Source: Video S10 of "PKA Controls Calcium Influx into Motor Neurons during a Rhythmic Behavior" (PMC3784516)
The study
The authors use mutants, transgenes and live calcium imaging to study how cAMP signalling and calcium channels act in the GABAergic neurons AVL and DVB during defecation, a rhythmic behaviour that includes posterior body wall muscle contraction (pBoc) and enteric muscle contraction (Exp).

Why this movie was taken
It belongs to the tests of two voltage-gated calcium channel subunits, EGL-19 (L-type) and UNC-2 (P/Q-type). It shows a young adult egl-19(n582); unc-2(lj1) double mutant carrying vjIs64, which expresses the calcium sensor GCaMP3 in AVL and DVB (green, brighter when calcium rises). DVB lies in the tail region, where its synaptic region contacts the enteric muscles. These double mutants are almost completely paralysed, so no extra immobilising mutation was used. Worms were on agarose with food under a cover slide; 40× oil objective, GFP filter. Single panel, 4 frames per second, printed clock 2:04.790 to 2:19.803 (about 15 s). No scale bar; no structures labelled.

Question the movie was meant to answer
What do GCaMP3 fluorescence in DVB's synaptic region and the visible muscle movements do during a defecation cycle in this mutant?

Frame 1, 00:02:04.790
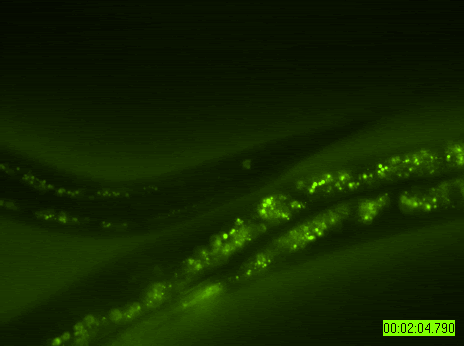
The defecation motor circuit of *C. elegans* runs from gut to neuron to muscle. Other work shows that an intestinal calcium oscillation, roughly every 50 s in wild type, times the cycle. Protons released by the gut trigger pBoc (PMC9374441). The gut peptide NLP-40 then activates the receptor AEX-2 on AVL and DVB, and the GABA they release excites the enteric muscles through EXP-1, producing Exp (PMC9120479). In this study's wild-type movie, DVB's synaptic region lights up about 6 s after the tail starts to shorten. This double mutant tests whether that calcium rise and the muscle steps survive reduced EGL-19 and lost UNC-2. EGL-19 also works in muscle, so a weak contraction would not by itself implicate the neuron.

The system looks quiescent, though one frame cannot show movement. Intestinal cells flank the lumen in paired rows, marked by autofluorescent gut granules whose brightness does not report calcium. These rows thin out before a dark, tapering tail. The small, faint, round spot there is probably DVB's cell body, as in the study's other movies; the synaptic region should lie across the tail from it, where a very faint beaded line follows the opposite body wall. The granule-rich gut beside it belongs to another worm or a folded-back body segment. The smooth, elongated bright patch along that second gut is unidentified; its position argues against DVB.

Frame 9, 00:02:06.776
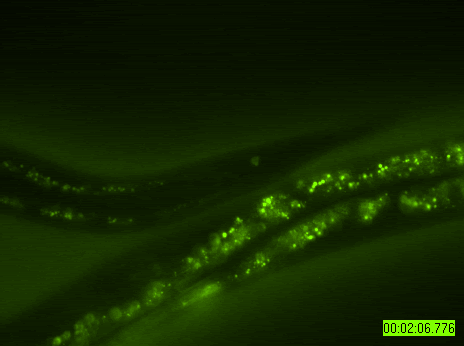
The tail of this nearly paralysed double mutant is moving while DVB stays quiet. For about the first second the posterior gut and the faint probable DVB spot creep tailward, then move faster over the last half second or so, with a slight sideways shift. The neighbouring granule-rich gut does not move, which rules out stage drift and makes a separate worm more likely, though a folded segment held in place is still possible.

The probable DVB spot travels somewhat farther than the gut granules, so this part of the tail lengthens slightly if anything. That does not look like pBoc, in which posterior body wall muscles shorten the region and draw the tail forward. It could be residual locomotion or relaxation after an earlier contraction; nothing here separates them.

The spot does not brighten, so there is no sign of a calcium rise in DVB and nothing resembling Exp. This movement therefore probably does not depend on a DVB calcium rise.

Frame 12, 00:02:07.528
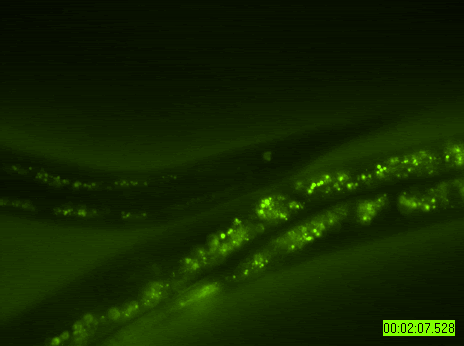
The posterior body of this mutant keeps sliding tailward while DVB stays quiet. Gut cells and the probable DVB spot follow the body's existing curve: the movement is slow at first, fastest in the middle quarter-second or so, then slower. With no new bend and no visible change in lumen width, this looks like the body being displaced along its own track, probably by weak residual backward movement or by muscle relaxing farther forward, outside the view.

The hindmost gut granules travel slightly farther than the DVB spot, so the earlier hint of lengthening does not persist. A few pixels of gut-to-DVB shortening are too little to call pBoc, since that step should pull the tail forward. Even so, the movement shows that some body muscle can still generate force or relax measurably despite the near-paralysis.

The DVB spot does not brighten and no Exp-like jerk appears, so there is still no evidence that the gut has activated this neuron.

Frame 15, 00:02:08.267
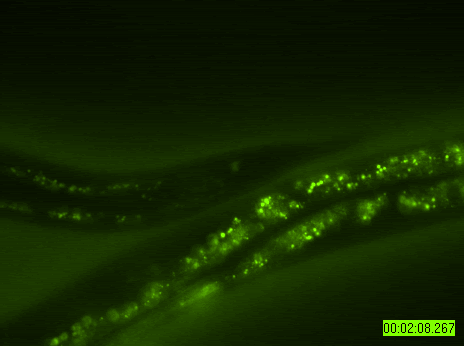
The posterior body wall muscles are now probably contracting, the start of pBoc. The probable DVB spot reverses and is drawn headward, slowly at first and faster with each quarter-second. The gut granules farther forward shift only slightly headward and the hindmost ones somewhat more, so the distance from gut to DVB shortens by roughly a fifth. The tail tip region draws in as well. This gradient fits local shortening, whereas sliding along the body's track would carry gut and DVB together.

In other work, protons from the gut drive pBoc by acting directly on these muscles, without needing DVB (PMC9374441). That would explain a contraction while the neuron stays quiet, and it suggests the gut clock still works and that the muscle's remaining EGL-19 activity is enough to shorten it.

The DVB spot does not brighten; its slight fading is probably motion or focus blur. In the study's wild-type movie, DVB activates about 6 s after the tail begins to shorten, so its silence here is not yet a defect.

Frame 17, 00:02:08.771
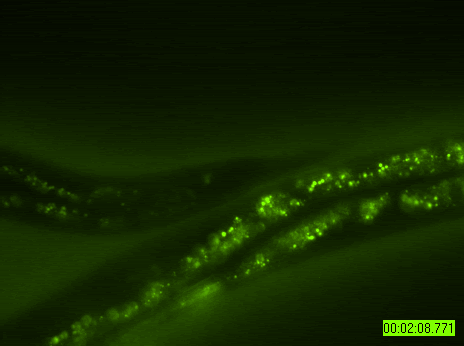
The probable pBoc is now nearing its full extent: posterior body wall muscles keep shortening the tail, and the pull spreads forward into the gut-bearing region. The probable DVB spot continues headward, but its movement slows in the second quarter-second, while the gut granules speed up. The gut-to-DVB distance therefore shortens by roughly another tenth, mostly early, before gut and tail move more nearly together. This supports the pBoc reading over passive sliding, although bending or headward locomotion may also contribute.

The gut also curves more sharply and its paired rows draw closer together, probably because the contracting body wall deforms the intestine. The hindmost granules blur, so tilt or a focus shift could explain part of this apparent narrowing.

DVB still does not brighten, and its faintness is unreliable as a calcium reading during this movement. The contraction began only about a second ago, so the neuron's expected activation window has not yet arrived.

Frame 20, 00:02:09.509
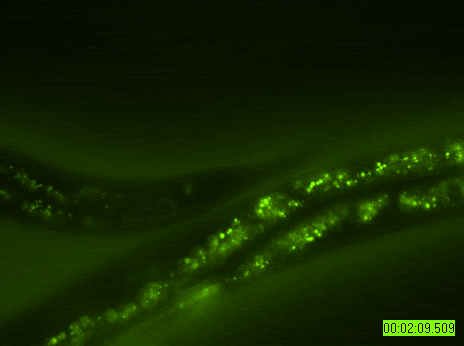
The probable pBoc is reaching its plateau: posterior body wall muscles are still pulling the tail headward, but each quarter-second adds less movement. The DVB spot slows steadily, from first step to last by more than half, and the gut granules slow with it.

Gut and tail now travel mostly together, and the gut-to-DVB distance shortens by only about another twentieth, bringing the total to nearly a third. The shortening has probably shifted to muscle farther forward, outside the view, although weak forward locomotion could add to the shared displacement. The neighbouring gut moves only slightly in the same direction, probably dragged by contact, which is far too little to explain the tail's travel. Faint rounded outlines have come into view between the gut rows and DVB, probably the hindmost gut and rectal cells pressed together or tilted into focus.

DVB's cell body remains dim, with no Exp-like movement of its surroundings. About two seconds have passed since the contraction began. DVB lit up about 6 s after contraction onset in the study's wild-type movie, so its activation would still be several seconds away. The slowing tail should make its signal easier to read.

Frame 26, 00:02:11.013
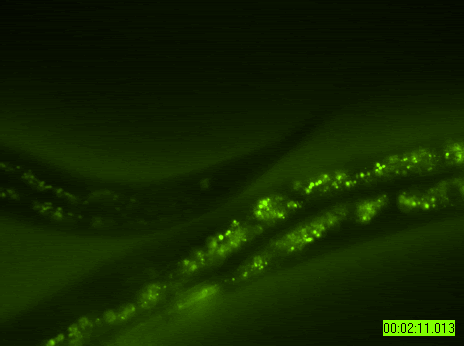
The posterior body wall muscles are now probably relaxing, which ends the pBoc-like contraction. The headward pull stalls for about the first quarter-second. DVB and the gut then return tailward, slowly at first and fastest in the last quarter-second, while the neighbouring gut stays almost still. DVB moves roughly one and a half to two times as far as the gut granules, so the gut-to-DVB stretch regains about 7% of its length; the rest of the return reflects lengthening farther forward or weak backward locomotion.

Before this return, the tapering tail tip swings away from the neighbouring worm within about half a second while DVB hardly moves. Either the tip sprang free of the neighbour's body or a local muscle bend moved it; it is not by itself evidence of Exp.

About three and a half seconds have passed since contraction began, still short of the roughly 6 s at which DVB lights up in the study's wild-type movie. The cell body is dim and no hindgut jerk is visible, but at this stage silence is expected and says nothing about the channels.

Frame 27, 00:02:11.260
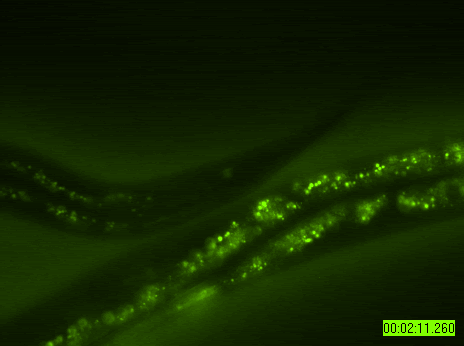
The posterior body wall muscles are now probably relaxing within the tail itself. DVB moves tailward nearly twice as far as the gut granules in this quarter-second, so the gut-to-DVB distance regains roughly a tenth, and the tapering tail tip also extends away from the gut. The hindmost granules move a little farther than those ahead of them, a tailward gradient that reverses the one seen as contraction began. This strengthens the reading of a pBoc followed by relaxation, although backward movement probably still adds to the shared displacement, as the neighbouring gut barely moves.

DVB's cell body stays about as faint as before, and no separate hindgut jerk marks Exp: the tail stretches out smoothly, as muscle relaxation would explain. Less than four seconds after contraction began, the neuron is not yet due to fire by the timing of the study's wild-type movie.

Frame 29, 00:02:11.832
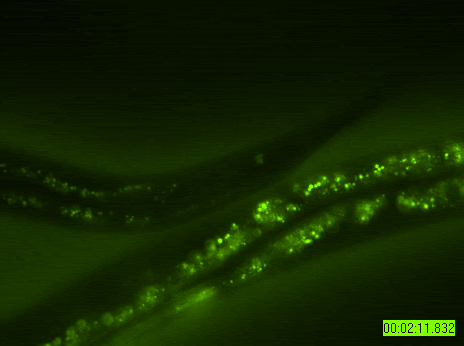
Posterior body wall muscles are still relaxing, and the lengthening now extends forward into the gut-bearing region. DVB and the tapering tail move tailward quickly throughout. At first DVB outruns the hindmost gut granules, then those granules nearly match it while the gut ahead of them speeds up. Overall DVB travels farthest, the hindmost granules somewhat less, and the granules farther forward roughly half to three-quarters as far as the hindmost. Simple sliding would carry them equally, so the gradient supports muscle relengthening and stretching of the attached gut, though backward movement probably contributes to the shared displacement.

DVB's cell body looks slightly crisper, but so do the gut granules, whose autofluorescence does not report calcium, so better focus is likelier than a calcium rise. The hindgut makes no separate Exp-like jerk. About four seconds after contraction began, DVB is only now approaching the time at which it lights up in the study's other movies, some 5 to 6 s after contraction onset, so nothing can yet be said about failed activation.

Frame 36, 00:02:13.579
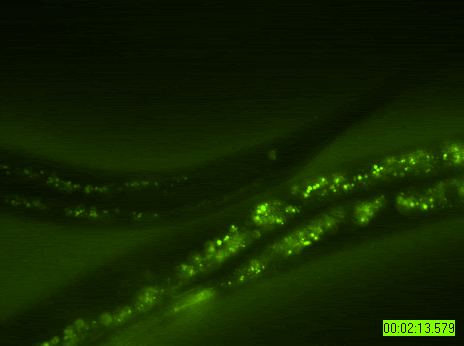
DVB has reached its expected firing time and gives at most a very weak response. From about 2:12.8, a little over 5 s after contraction began, the faint line along the body wall opposite DVB's cell body brightens in its tailward part, nearly doubling a very low contrast. That is where DVB's synaptic region lies in the study's other movies, and where the same genotype shows a weak spike at a similar delay. The beaded part of the line farther forward, the gut granules and DVB's cell body do not brighten, so a general focus change is unlikely, but the change is only about a fifth as strong as that weak spike. A small calcium rise is therefore possible; the process tilting into focus as the tail settles is also possible. The unchanged cell body does not argue against a rise, because it stays flat even during the weak spike in the other animal.

The posterior body wall muscles are meanwhile still relaxing, and the tail's return is slowing. DVB creeps tailward, the hindmost gut granules travel nearly as far, and those farther forward only about a third as far, so most of the lengthening is in the gut-bearing region. The neighbouring gut hardly moves. No hindgut jerk suggests Exp, so any calcium entry left without UNC-2 and with reduced EGL-19 has not produced a visible enteric contraction.

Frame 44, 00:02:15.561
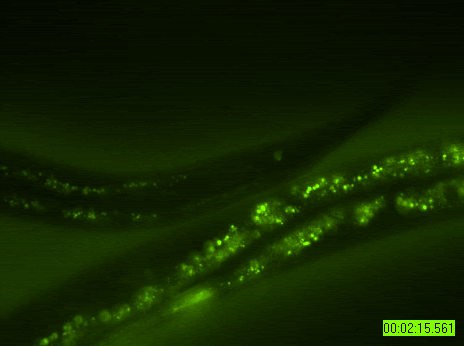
The posterior body wall muscles are completing their relaxation, and the last lengthening has moved back into the tail itself. DVB creeps tailward for a little over a second, then stops, while the hindmost gut granules advance only slightly, so the gut-to-DVB distance gains roughly a twentieth. The slow, decelerating approach to a stop fits muscle and cuticle settling back to resting length after pBoc. In the final quarter-second, gut and DVB both slip slightly headward, too little to call a new contraction.

The faint brightening of the line opposite DVB's cell body holds until about 2:14.3 and then sinks back, so it lasted roughly 2 s, as a weak calcium rise would, though a passing focus change could look alike. The hindgut makes no abrupt Exp-like jerk. About eight seconds after contraction began, the cycle has probably passed Exp time with no strong DVB activation.

A separate event occurs beside the neighbouring gut. At about 2:14.8 the smooth, tapered patch brightens by about a quarter over its surroundings between one frame and the next, while nearby granules stay constant and nothing there shifts. Such a sudden rise is best explained as a calcium transient in a sensor-expressing cell, probably a muscle or another neuron, and its tie to this tail's cycle is unknown.

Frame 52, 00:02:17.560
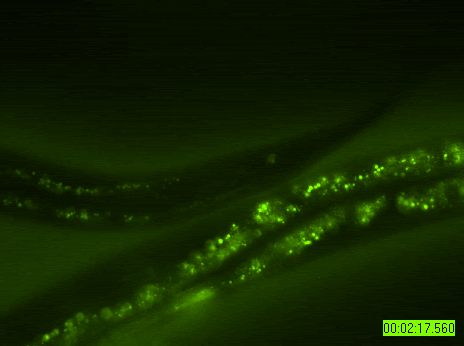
The posterior body of the mutant is now being carried slowly headward as one unit, with no sign of DVB activation. The DVB spot, the hindmost gut granules and those farther forward all travel nearly the same distance along the body's curve, so the gut-to-DVB distance hardly changes. In the probable pBoc, DVB moved faster and outran the gut as the tail shortened. This drift is therefore probably weak forward locomotion or shortening of muscle outside the view, not a second pBoc. In other work on freely moving worms, forward movement becomes likelier just after expulsion (PMC4657007), so the drift may belong to the cycle even though no Exp was seen.

The small headward slip in the last note was its beginning; lasting about two seconds, it makes brief elastic recoil less likely. The neighbouring gut creeps very slightly the opposite way, which excludes stage drift. The patch beside that gut is fading steadily from its sudden rise, as a calcium signal decays.

About ten seconds after contraction began, DVB's cell body is as dim as before, the line opposite it is at its resting faintness, and the hindgut makes no separate jerk.

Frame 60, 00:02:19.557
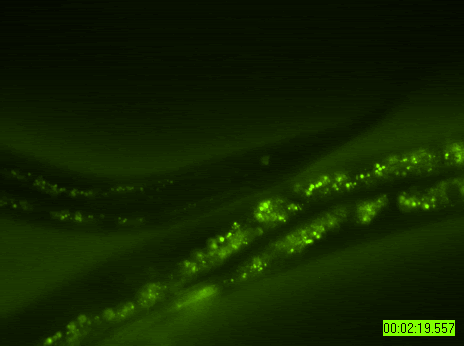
The mutant's posterior body continues its slow headward drift, with no DVB activation about twelve seconds after the probable pBoc began. DVB and the hindmost gut granules travel almost equally, and those farther forward only slightly less, so the tail keeps its length. The drift eases toward the end, which still fits weak forward locomotion or shortening of muscle outside the view better than a second pBoc. The neighbouring gut barely moves, and the patch beside it has faded almost to its earlier level.

Over this cycle, then, body wall muscle probably completed pBoc, DVB gave at most a faint, brief response in its synaptic region, and no Exp-like jerk followed. That fits the gut clock and proton signal working upstream, with reduced EGL-19 and lost UNC-2 limiting calcium entry into the neurons. The block need not lie in DVB alone: in other work complete AVL action potentials could not be evoked in this double mutant and its periodic expulsions were lost, and AVL normally drives DVB through gap junctions (PMC9120479). This movie alone cannot show whether NLP-40 was released, and weak enteric muscle could also contribute to the missing Exp.

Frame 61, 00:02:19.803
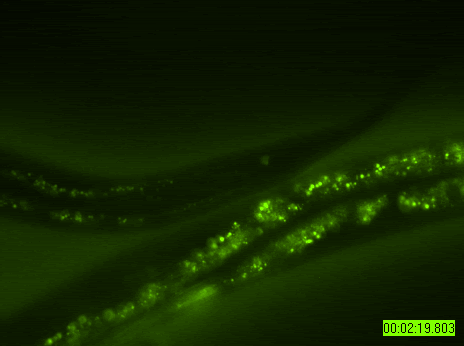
The mutant's tail has come to rest, with DVB inactive. DVB and the hindmost gut granules hold position to within about a pixel over this quarter-second, so the slow headward drift that was easing has paused or ended. The gut-to-DVB distance is unchanged, which means the posterior body wall muscles are neither shortening nor relengthening measurably.

With the tail still, motion cannot be blurring the view, yet neither DVB's cell body nor the line opposite it is brighter than at rest, and the hindgut makes no Exp-like jerk. The recording ends about twelve seconds after the probable pBoc began, roughly twice the delay to DVB's spike in the study's wild-type movie. This cycle therefore passed without a strong DVB spike; the faint brightening at about 2:13 to 2:14.3 was at best a weak remnant. The result fits a need for EGL-19 and UNC-2 in calcium entry, but one double-mutant cycle cannot separate the two channels' contributions.

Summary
In other work, a gut calcium clock drives each cycle. Protons make body wall muscles contract (pBoc), then NLP-40 activates AVL and DVB, whose GABA excites the enteric muscles (Exp). In the study's wild-type movie DVB's synaptic region lights up about 6 s after contraction begins. In this double mutant the tail first slid tailward (2:04.8–2:07.5) with its length nearly constant. From about 2:07.5 DVB's probable cell body reversed and moved headward faster than the gut, shortening the gut-to-DVB stretch by about a fifth by 2:08.3 and a third by 2:09.8. This is probably pBoc, driven by muscle that keeps some EGL-19 function. The muscle relaxed from about 2:10 to 2:15, and that stretch returned to roughly its starting length. Between about 2:12.8 and 2:14.3 the faint line opposite DVB's cell body, probably its synaptic region, brightened very slightly. No Exp-like jerk followed. Gut and tail then drifted headward as a unit, probably by weak locomotion, and rested by 2:19.8. The neighbouring gut barely moved, so stage drift cannot explain these movements.

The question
The movie answers partly. During one cycle, probable pBoc occurred without a strong DVB calcium spike or visible Exp. Contraction shows between 2:07.5 and 2:09.8 (2:08.267 is clearest), and re-extension between 2:11.260 and 2:15.561. The expected DVB response falls near 2:12.8–2:13.8. There the synaptic region shows at most a change about a fifth as strong as the weak spike in the study's other movie of this genotype, so a small calcium rise and a focus change both remain possible. The dim cell body cannot decide this, since it stays flat during that weak spike too. The result fits reduced calcium entry through EGL-19 and UNC-2, and other work finds AVL's action potentials and expulsion lost in this double mutant (PMC9120479). One cycle cannot separate the channels, and weak enteric muscle could also hide Exp.

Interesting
First, the tail moved tailward just before probable pBoc and drifted headward afterwards. In freely moving worms backward movement is slightly more likely about 8 s before pBoc and forward movement more likely after expulsion (PMC4657007), so these may be remnants of that cycle-linked locomotion. Confidence is low: the study's wild-type movie shows no such slide before pBoc. Aligning many cycles to pBoc onset, with intestinal calcium imaging, would tell.

Second, contraction took about 2–3 s but re-extension over 4 s. The study's wild-type tail also shortens in about 2 s and returns more slowly, so the asymmetry need not come from reduced EGL-19; passive muscle and cuticle mechanics are likelier. Comparing strain along the body across genotypes would test this.

Third, the smooth, tapered patch beside the neighbouring gut brightened by about a quarter over its surroundings in a single frame at about 2:14.8 and faded over the next 5 s, while granules nearby stayed constant. This is probably a calcium transient in a sensor-expressing cell. Its identity, perhaps a muscle, and any link to the cycle are uncertain. Imaging over several cycles with a cell-type marker would show whether it repeats in phase.

